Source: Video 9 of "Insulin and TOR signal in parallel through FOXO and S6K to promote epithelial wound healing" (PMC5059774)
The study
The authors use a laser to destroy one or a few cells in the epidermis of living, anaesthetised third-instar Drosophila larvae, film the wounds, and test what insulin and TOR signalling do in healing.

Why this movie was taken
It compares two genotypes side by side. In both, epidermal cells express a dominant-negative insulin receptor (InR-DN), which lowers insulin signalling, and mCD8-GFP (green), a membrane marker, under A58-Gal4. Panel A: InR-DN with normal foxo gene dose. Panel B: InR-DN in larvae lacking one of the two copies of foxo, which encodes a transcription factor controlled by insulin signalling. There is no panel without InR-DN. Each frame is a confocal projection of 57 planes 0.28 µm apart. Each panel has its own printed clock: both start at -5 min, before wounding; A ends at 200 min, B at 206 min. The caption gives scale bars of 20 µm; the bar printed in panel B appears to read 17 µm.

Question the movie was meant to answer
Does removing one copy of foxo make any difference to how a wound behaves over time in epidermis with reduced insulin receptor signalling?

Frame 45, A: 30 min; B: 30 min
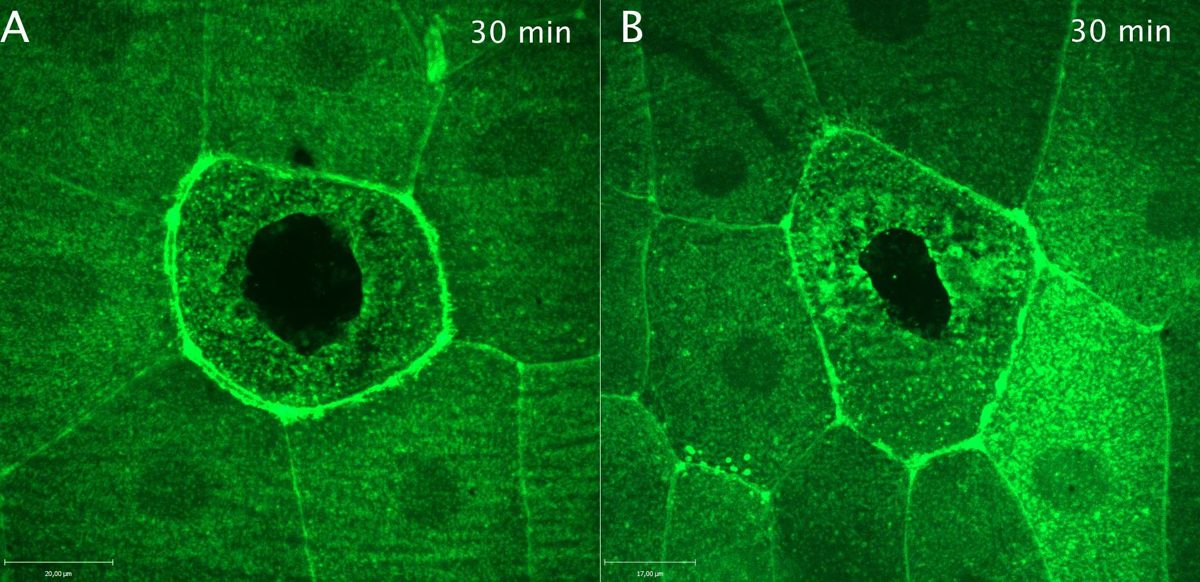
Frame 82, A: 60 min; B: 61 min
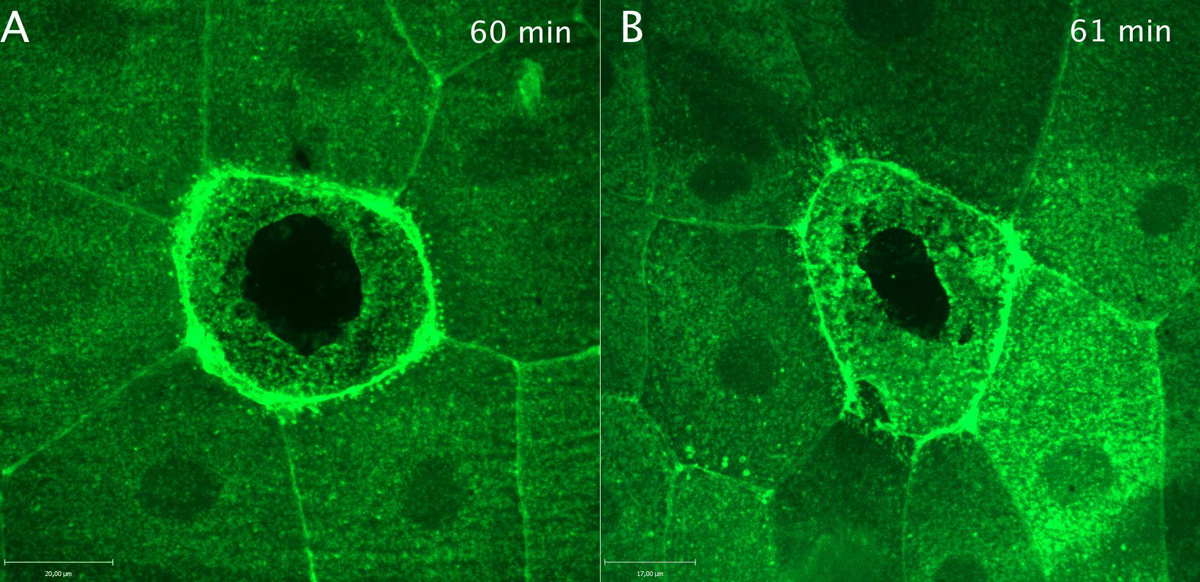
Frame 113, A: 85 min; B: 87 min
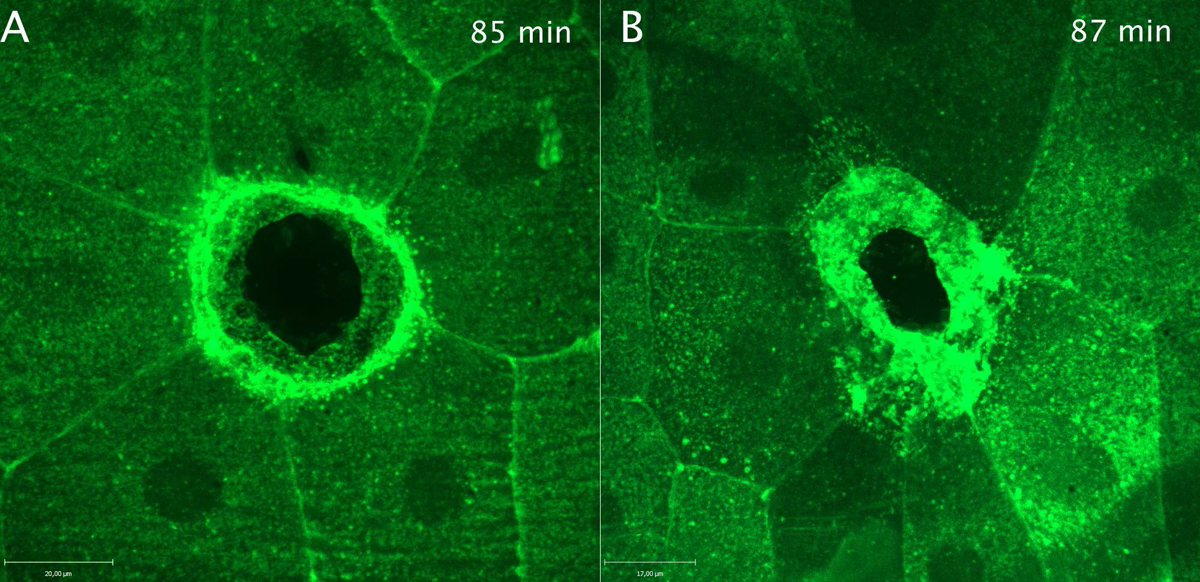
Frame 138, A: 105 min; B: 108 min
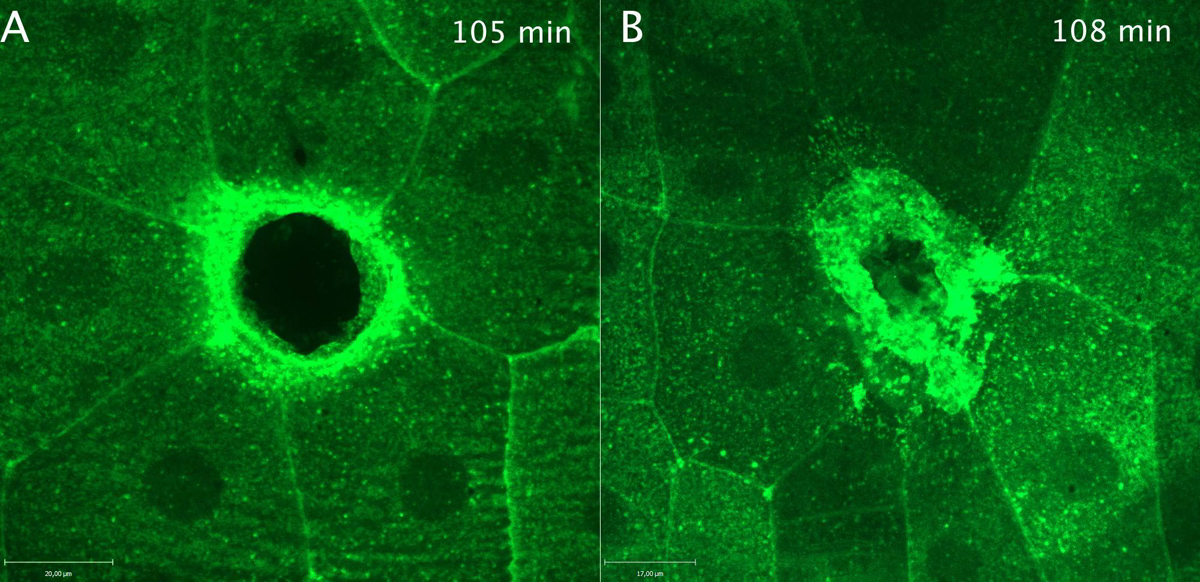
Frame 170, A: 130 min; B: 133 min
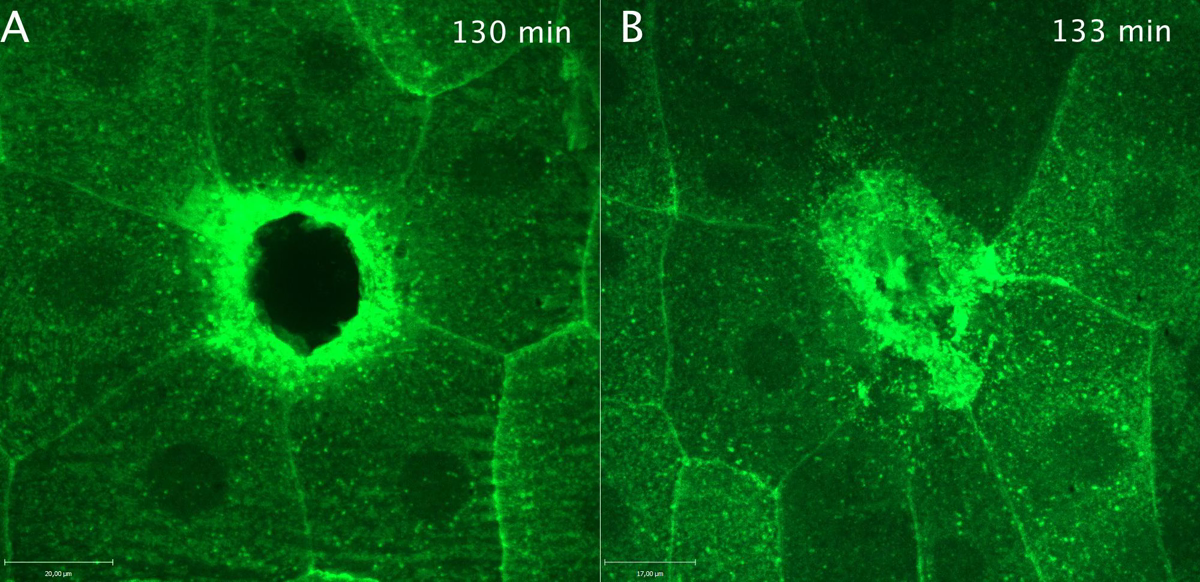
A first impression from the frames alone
Lower foxo dose may bring forward the switch from rim contraction to crawling, rather than only speed closure. Seen: both wounds draw in behind a rim until about 60 min. In B the smooth rim then breaks up round most of the perimeter within about 6-11 min (66-77 min), while the enclosed area is still large. Remnants brighten without shrinking, pockets open with almost no signal and then fill with mCD8-GFP by 82-87 min, and the central hole fills by 108-118 min. A keeps a continuous rim down to the hole's edge and shows thin sheets only from about 130-135 min. Inference: the pockets are windows through the debris. They were empty when they opened, so their filling may time the passage of B's living front. Neighbours spreading beneath debris would also add signal in the projection and make remnants look brighter. On this reading Foxo level sets when cells leave the rim mode, not just how fast they move. Caveats: one wound per genotype, a smaller laser hole in B, and collapsing debris could mimic the sequence.

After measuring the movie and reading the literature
Early rim loss accompanies rescued wound healing
In fly larval skin with weak insulin signalling, the one filmed wound with half the normal foxo dose lost its smooth bright edge earlier than its single partner, but one control wound and one wound rescued by another gene frayed early too, so this is probably part of restored normal healing and not proof of a foxo-controlled switch.

What would settle this claim is missing: replicate size-matched wounds, a marker separating dead from living membrane, and side views. What follows rests on one wound per genotype.

The larval epidermis closes a single-cell wound in two ways at once: neighbours draw a myosin-rich rim inward, and thin basal lamellipodia spread inside it. The reader saw the rim of the InR-DN foxo/+ wound (B) fall apart early and proposed that Foxo sets when cells leave rim mode for crawling.

The rim difference is real in these two wounds. B's rim stands out over about 80% of the perimeter until 61 min, 70% at 66 min and about 50% at 71 min, with 1320-1160 um2 still enclosed. A keeps a broadening rim to 110 min and about 700 um2. B's hole fills at 103-118 min, A's from about 130 min.

The pocket argument does not hold as stated. The left pocket's core read 62-71 when the hole read 25-26 and the nearest neighbour spots 70-91, so it was not empty; cells may already have been beneath it (inference). The right pocket was darker, 51-63, and then rose above neighbour level, as displaced debris would. Remnant brightening is about what compression would give (inference).

Early fraying is not special to reduced foxo. In control Movie 2A sheets lie inside an intact rim by 14-22 min, and the rim frays at 46-62 min, at 63-52% of its early area. In Movie 10 the slow rapamycin wound keeps its rim and the S6K-rescued one frays, with foxo untouched. Printed stills agree: 2 of 2 other InR-DN foxo/+ Src-GFP wounds look frayed or filled at 60 min, but so do the matched controls. One printed InR-DN foxo/+ wound keeps a myosin ring at 65 and 136 min, so loss of the membrane rim need not mean loss of the cable.

Against this reading: pure tempo does not explain why B lost its rim at a larger remaining area than A; printed mCD8 controls keep rounder rings than B; and control Movie 2A frays less completely. B's smaller laser hole could contribute.

The paper reports the rescue, 120 against 180 min, n=12 and 20, and large wounds agree. It does not time rim loss in the parts I read. Crawling through debris by larval cells was described earlier (PMC479041). The best reading is restored normal healing; a foxo-set switch is possible but not supported.

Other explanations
1. foxo dose sets the switch from rim contraction to crawling (proposed; about 10%). For: area at rim loss differs, B 1320-1160 um2, A below about 700 (1 v 1); by eye an edge frayed or filled at 60 min in 2 of 2 other printed InR-DN foxo/+ wounds, and a ragged one in the printed large wound at 120 min where InR-DN keeps a band. Against: the matched Src-GFP controls in the same figures also look frayed or spiky, so the stills fit simple rescue; lamellipodia and rim coexist; myosin ring persists; the Movie 10 contrast needs no foxo change; an InR-DN wound with full foxo is filled and feathered at 120 min with little visible shrinkage, and another is ragged at 60 min, though those larvae died during healing.
2. Geometry or laser damage (about 15%). For: hole 190 against about 415 um2, elongated cell and patchy neighbour GFP in B; A's rim nearly meets its large hole while B has a wide debris sheet left to tear. Against: control Movie 2A frays too.
3. Debris collapse alone (about 8% for the whole; likely for part). For: brightening matches area loss, right pocket overshoots neighbours. Against: smooth lobes enter B's hole from about 77 min and it fills at 103-118 min.
4. Drift, focus, splicing (about 2%): both panels update together at regular steps.

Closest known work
PMC5059774 (source, opened): same wounds and rescue, faster closure, lamellipodia together with a cable; it does not score rim fraying.
PMC479041 (opened): larval puncture wounds; epidermal cells spread along and through a debris plug led by lamellipodia, with no actin cable seen. Same idea of cells moving through debris; differs in wound type, later times, no insulin or foxo test.
Abstract only, not opened: PMC4510701 (gap geometry and coexistence of crawling and cable), PMC5735930 and PMC13329811 (Clytia crawling and purse string), PMC5585410 (keratinocyte FOXO1 deletion improves diabetic healing).
Left as new: only the unreplicated possibility that rim loss occurs at a larger remaining area when foxo is halved. Five searches returned no abstract stating that.

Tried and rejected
A ray-based rim finder locked on to debris in B. First pocket and hole masks were misplaced (redone in 28 and 44). A minimal-path rim clipped both wounds. A fixed-marker watershed leaked into A's lower neighbour in many frames; its sector fall in B (0.82 at frame 82 to 0.42 at 95) still agrees. The tracked watershed is good for B to frame 88-95 and for A from about frame 95; later B values climb back to 0.72-0.92 because the contour sits on debris or the hole edge, and were not used. It detected the fraying visible by eye in control Movie 2A. My first statement that the left pocket was near neighbour level was softened after core medians. Total wound brightness was dropped because bright neighbours contaminate it. Movie 10 was judged by eye only.

